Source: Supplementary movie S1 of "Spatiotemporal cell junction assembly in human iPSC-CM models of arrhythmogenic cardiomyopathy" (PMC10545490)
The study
The authors use cardiomyocytes made from human induced pluripotent stem cells to model arrhythmogenic cardiomyopathy (ACM), an inherited arrhythmia disorder. ACM cells are heterozygous for the truncating variant R413X in the desmosome gene PKP2; WT cells are the isogenic control. They study cell junctions in cell pairs and calcium propagation in tissues.

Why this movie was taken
It compares four engineered tissues, stacked top to bottom and labelled WT + Veh, WT + SB, ACM + Veh and ACM + SB. Veh is DMSO; SB is SB216763, a GSK-3 inhibitor used to activate Wnt/β-catenin signalling. Cells grow on micro-molded gelatin in a shape with a large base and a long narrow neck. Tissues are paced at 1 Hz by point stimulation at the larger base. Colour overlays the calcium signal from the dye X-Rhod-1; the colour scale is not given. Printed clock 0 to 105 ms, about 2.5 ms per frame. Scale bar length and culture day (6 or 9) are not stated for the movie.

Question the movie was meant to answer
How does the calcium signal spread through each tissue over time, and does this differ with genotype or treatment?

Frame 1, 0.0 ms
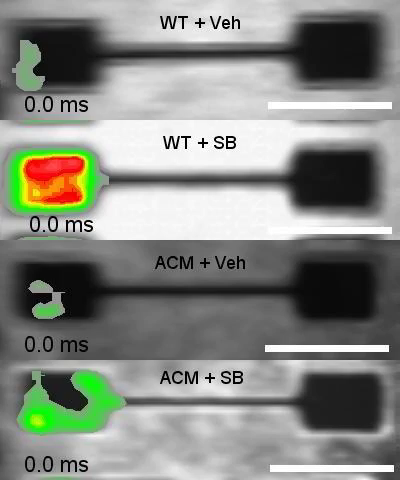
Each strip is a sheet of human iPSC-derived cardiomyocytes: a broad paced base, a narrow neck and a second broad pad at the far end. The stimulus depolarizes cells in the base. Current then passes through gap junctions into resting neighbours, brings them to threshold and opens their sodium channels, so the action potential regenerates from cell to cell. In each excited cell, L-type channels admit calcium that triggers further release from the sarcoplasmic reticulum, and X-Rhod-1 reports that rise, slightly behind the voltage. Desmosomes, which contain PKP2, hold the cells together mechanically and in other work help stabilize gap junctions and sodium channels at contacts. The test is whether the R413X variant slows this relay and whether GSK-3 inhibition changes it.

At 0 ms all four tissues have calcium signal in the paced base, while the necks and far pads are still at rest. WT + Veh and ACM + Veh show only small patches, so their cells are probably just starting release. ACM + SB has recruited most of its base up to the neck entrance, and WT + SB nearly all of it, at higher signal. These head starts may reflect faster local activation or simply different clock alignment, so travel time along the neck will be the fairer comparison.

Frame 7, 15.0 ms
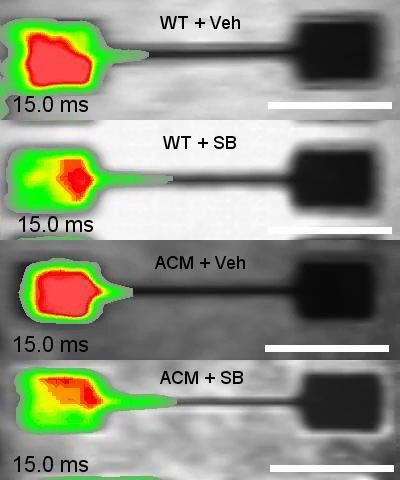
Excitation has filled the paced bases and entered all four necks, while the far pads stay at rest. In both vehicle tissues, the base cells recruit one another from the paced side toward the neck over about 10 ms, as expected if each newly fired cell feeds current to its neighbours through gap junctions. ACM + Veh reaches its neck entrance first, near 7.5 ms, but then creeps forward. WT + Veh enters after 10 ms and by 15 ms is further along. That could mean weaker coupling or excitability in ACM, but optical blur from the base makes the first stretch unreliable. WT + SB lingers at the entrance, then surges late, while ACM + SB advances more steadily and keeps a slight lead.

In WT + SB, the paced side of the base is already fading. Calcium reuptake normally takes hundreds of milliseconds, so the overlay probably tracks rate of rise rather than calcium level, and my earlier "higher signal" should not be read as more calcium.

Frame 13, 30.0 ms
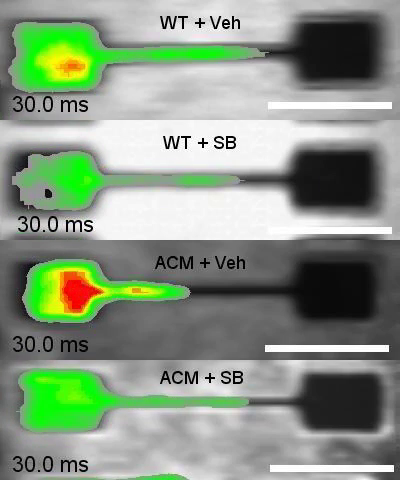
The relay runs along the necks of all four tissues, and the genotype difference is now clear of the base blur. Over these 15 ms the excited front in WT + Veh covers about two-thirds of the neck, roughly twice the distance of ACM + Veh. WT + Veh passes both SB tissues and nears the far pad, while ACM + Veh is not yet halfway along its neck. Slower relay fits weaker gap-junction coupling or less sodium current at PKP2-deficient contacts; in other work, iPSC heart muscle with no PKP2 at all conducted slowly and had no functional sodium current (PMC10932571). Calcium alone cannot separate these here. ACM + SB advances about a quarter farther than ACM + Veh, and WT + SB falls behind WT + Veh, so SB gives no sign of speeding WT.

The WT + SB front stands still between about 20 and 27.5 ms, but WT + Veh also nearly halts from 17.5 to 22.5 ms and ACM + Veh from 20 to 27.5 ms. Separate tissues hesitating at similar times and different places argue against a local conduction delay; a weak leading signal dipping below the display threshold is likelier.

Signal fades from the paced side first, and a stronger band moves down the WT + Veh and ACM + Veh necks, which supports the rate-of-rise reading. ACM + Veh keeps strong signal near its neck entrance, perhaps because recruitment or release there is more prolonged.

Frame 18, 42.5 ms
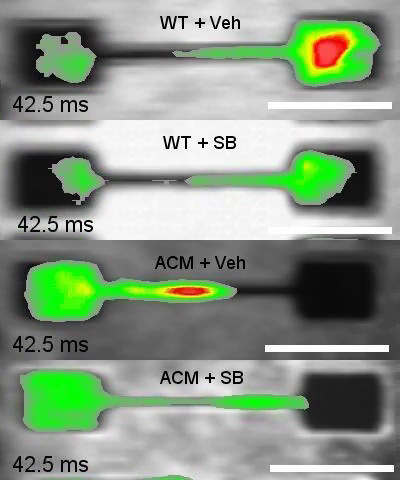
Excitation has now crossed the neck in both WT tissues and is spreading through the far pads, whereas ACM + Veh is still relaying cell to cell about two-thirds of the way along its neck. WT + Veh cells reach the pad near 32.5 ms, with WT + SB only a frame or so behind. WT + SB had already filled its base at 0 ms, while WT + Veh entered its neck only after 10 ms, so the WT + SB trip took longer and its near-tie reflects a head start. Inside the pad the WT front fans out and advances more slowly than it did along the neck, probably because a few neck cells must supply current to many resting ones. Less aligned pad cells could also contribute.

ACM + SB only touches its pad at 42.5 ms, and its front moves modestly faster than that of ACM + Veh, far short of the WT + Veh pace.

WT bases and proximal necks go quiet while the pads light up, again fitting a rate-of-rise signal. Both ACM bases stay active, so their calcium rise may be more prolonged or less synchronous, with or without SB.

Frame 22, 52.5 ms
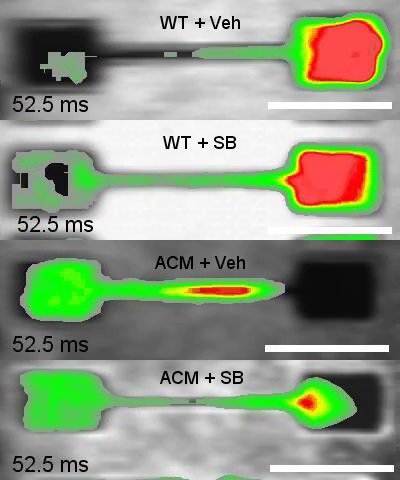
The WT pads now go through their steep phase of calcium release, while excitation in ACM + Veh is still short of its pad. In WT + Veh, strong signal fills nearly the whole pad by 50 ms. WT + SB follows about 5 ms later, from neck side to far edge. Weak signal precedes the peak by several milliseconds, probably because triggered release accelerates after it begins.

ACM + SB cells near the neck mouth recruit the pad in a widening fan, with a strong focus by 52.5 ms. ACM + Veh slows briefly around 42.5 ms and then continues to the last stretch of neck, so its delay looks like slow conduction rather than block. ACM + SB leads by at least 10 ms at the pad, though part of that is its head start.

Weak signal returns in the WT + SB base at 50 ms, about 17 ms after a similar brightening at 35 ms, and the WT + Veh base also strengthens at 47.5 to 50 ms before fading. Neither return has a travelling front, so they are not second beats. Their spacing, close to that of the front's earlier hesitations, points to a periodic fluctuation in the recording rather than a cellular event.

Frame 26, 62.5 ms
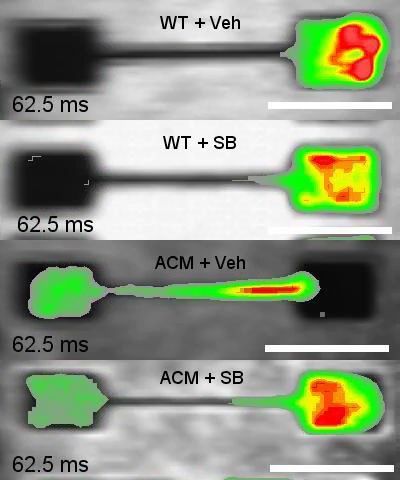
ACM + Veh has finally delivered excitation to its far pad, so its relay is slow but not blocked. Its leading cells reach the pad near 55 ms, over 20 ms after WT + Veh and about 12.5 ms after ACM + SB. The front then slows at the neck mouth and begins to bulge. The few neck cells may now have to charge many resting pad cells, but this front also slowed in mid-neck near 25 and 42.5 ms, at the same spacing of about 17 ms. The pause at the mouth is therefore at least partly the periodic fluctuation and is weak evidence for current loading.

ACM + SB cells carry excitation almost to the far edge of their pad, with the strongest signal spreading from the neck mouth in uneven lobes.

Both WT pads are leaving their steep release phase. WT + Veh fades from the neck side first, in order of activation; WT + SB fades less evenly. The WT + Veh base and nearly all of its neck are silent, and the patches in the WT + SB base vanish by 60 ms, as a passing fluctuation would. Both ACM bases still signal, and ACM + Veh along its whole neck too, so calcium in those cells is probably still rising.

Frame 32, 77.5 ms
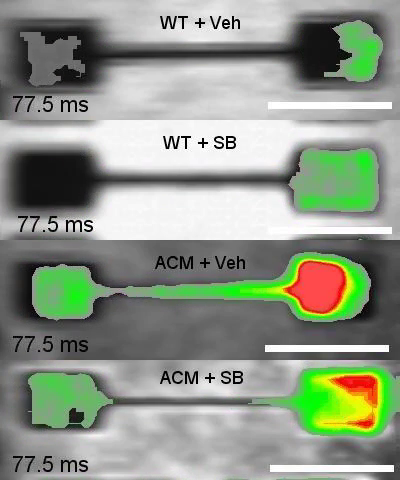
ACM + Veh cells now recruit most of their far pad: excitation leaves the neck mouth as a widening fan, spreads to both sides and stops just short of the far edge by 77.5 ms. The fan never stalls, so even with weak coupling or low sodium current, neck cells still supply enough current to bring the pad to threshold. ACM + SB had recruited the same share of its pad 15 to 19 ms earlier, so its 12.5 ms lead at the pad mouth grew slightly.

ACM + Veh still signals along its whole neck behind the front. A slow wave should leave a shorter active stretch, so each cell's calcium rise is probably prolonged.

ACM + SB's steep phase peaks near 70 ms, then retreats toward the far edge, while both WT pads fade. Weak signal returns along the necks of both SB tissues and in the WT + SB base at 67.5 to 70 ms, about 17 ms after the previous return, then fades again without a front. This looks like the same periodic fluctuation lifting cells near the display threshold.

The WT + Veh base, silent since 55 ms, shows faint patches from 72.5 ms in a tone that no advancing front has shown. They may mark the other side of zero, where calcium stops rising and starts to fall.

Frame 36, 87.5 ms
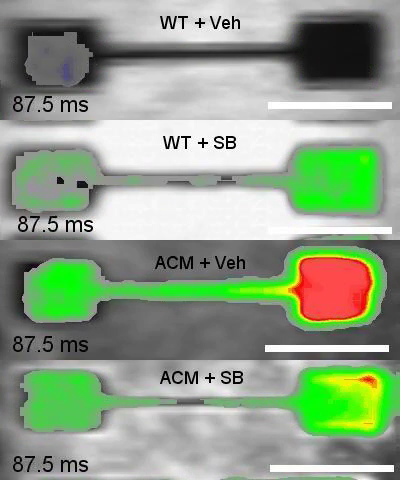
ACM + Veh cells complete the relay: excitation reaches the last resting cells at the far pad edge by about 85 ms, and steep calcium release fills nearly the whole pad by 87.5 ms. WT + Veh reached this stage near 50 ms and ACM + SB near 70 ms. The mutant tissue therefore conducts all the way, but late, and SB shortens that delay only partly. ACM + SB's strong signal shrinks to the far corners.

WT + Veh's pad falls silent, last at its far edge, so its steep release phase ends in the order it began. Its base meanwhile moves to a part of the scale never used by rising cells, most likely below zero. If the overlay is rate of change, calcium has peaked in these cells and is beginning to fall, while both ACM bases are still on the rising side.

Weak signal also returns across the WT + SB base and neck and strengthens in both ACM bases and necks, again about 17 ms after the last return and without a front, so it is the periodic fluctuation and not a second beat. Through its low points both ACM bases stay above threshold while the WT bases drop out, so a longer calcium rise in ACM cells still stands.

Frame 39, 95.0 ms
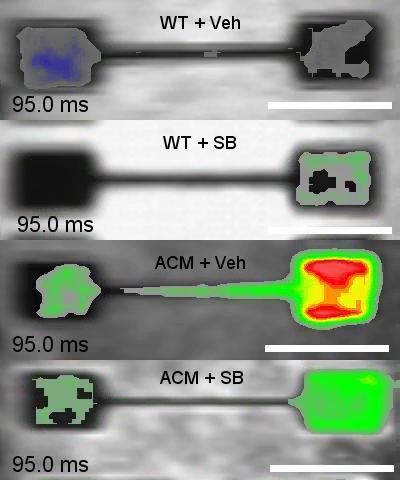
ACM + Veh cells in the far pad are now passing out of their steep calcium release, about 35 ms after WT + Veh reached the same stage. Signal weakens first through the middle of the pad, from the neck mouth across, and stays strongest along the two flanks. The fan reached those side regions later, so release ends roughly in the order it began. Behind it, only a short stretch of neck nearest the base goes quiet, as the periodic fluctuation reaches a low point; the base and the rest of the neck still signal.

ACM + SB cells lose their last strong corners, leaving a moderate, fairly even pad. WT + SB's pad dims into patches, and the weak signal in its base and neck vanishes within about 5 ms.

WT + Veh changes in the opposite sense: its whole base, then part of its pad and a few spots of neck, take on the tone on the far side of zero. This probably shows calcium beginning to fall, first in the base that fired first and then in the pad. It is not new excitation, although contraction or a baseline shift could add to it.

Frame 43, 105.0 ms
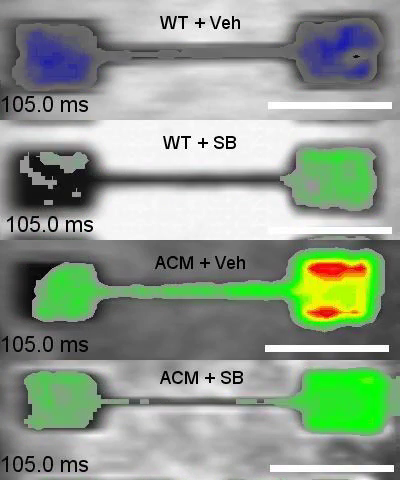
ACM + Veh cells in the far pad keep leaving their steep calcium release: signal drops further through the pad middle, and the late-recruited flanks shrink to small strong patches. WT + Veh is already in the next phase. Its base, pad and, within the last frame, its whole neck lie on the side of the scale opposite to rising cells, so calcium has probably begun to fall throughout the tissue while both ACM tissues are still on the rising side. WT + SB's base hovers around zero and its pad stays weakly positive.

Weak signal strengthens again in the bases and pads of WT + SB and ACM + SB, and in the ACM + Veh base and neck, about 17 ms after the last return. No front moves, and at 1 Hz the next stimulus is far off, so this is not a second beat. The same rhythm in every tissue, near 60 cycles per second, suggests mains-rate ripple in illumination or detection rather than a cellular change.

The lasting result is arrival: strong signal filled the WT + Veh pad near 50 ms, WT + SB 55, ACM + SB 70 and ACM + Veh 87.5. The mutant relay is slow but complete. SB's benefit looks partial, with one tissue per condition.

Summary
Paced cardiomyocytes depolarize their neighbours through gap junctions. Each newly excited cell regenerates the action potential and then releases calcium, which X-Rhod-1 reports slightly later. The overlay probably tracks rate of calcium change rather than its level: signal fades within tens of milliseconds, and WT + Veh later crosses to a part of the scale that rising cells never use.

At 0 ms all four bases already signal, most extensively in the SB tissues. By 30 ms excitation nears the far pad in WT + Veh but is not halfway along the neck in ACM + Veh. It reaches the pads near 32.5 ms (WT + Veh), 35 ms (WT + SB), 42.5 ms (ACM + SB) and 55 ms (ACM + Veh). Strong calcium release fills most of each pad near 50, 55, 70 and 87.5 ms, respectively. Every tissue therefore conducts to the end, with ACM + Veh last.

Release then subsides, earliest in the WT pads. From about 87.5 ms in the base and 90 ms in the pad, calcium in WT + Veh probably starts to fall, while both ACM tissues are still rising. Weak, frontless returns of signal recur about every 17 ms in all four tissues. They are probably mains-rate ripple in the recording, not second beats, and they also make the threshold-defined fronts seem to pause and surge.

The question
The movie partly answers the question. Calcium signal travels from base through neck to pad in every tissue, and the vehicle comparison is clear: neck transit takes roughly 20 to 22 ms in WT + Veh and 47 ms in ACM + Veh (30 and 62.5 ms frames).

The SB effect is smaller. Measured over whole ripple cycles, the ACM + SB front runs about 20% faster along the neck than ACM + Veh, at about half the WT + Veh speed. Timing from peak base signal to peak pad signal, which does not depend on where the clock starts, is about 67 ms in ACM + Veh and 52 ms in ACM + SB. SB does not speed WT: WT + SB runs at about 60% of the WT + Veh speed. One tissue per condition, the ripple, an unmarked stimulus time and an unspecified scale prevent a firm conclusion about rescue.

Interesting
First, pad filling takes about 17 to 20 ms in WT but 27 to 32 ms in ACM, and the WT fronts slow as they enter the pad. A few neck cells may struggle to charge many resting ones; in other work, narrow-to-wide patterns impair conduction in iPSC cardiomyocytes at fast pacing (PMC6610482). The ACM + Veh pause at the neck mouth is weak evidence, because the ripple produces similar pauses in mid-neck. Varying neck width while partly blocking gap junctions or sodium channels would test it.

Second, ACM cells seem to have a longer calcium rise, with or without SB. Both ACM bases stay on the rising side through whole ripple cycles to 105 ms, while the WT + SB base hovers near zero and the WT + Veh base reverses. Confidence is moderate, given the unknown scaling and possible motion. Simultaneous voltage imaging and raw single-cell calcium traces would test it.

Third, ACM + SB starts about 13 ms ahead at the neck entrance, and its lead over ACM + Veh widens only slightly by the far pad. SB might aid local capture as well as conduction, but clock misalignment could explain the head start. Confidence is low; recording the stimulus pulse and measuring capture latency in replicate tissues would separate these.

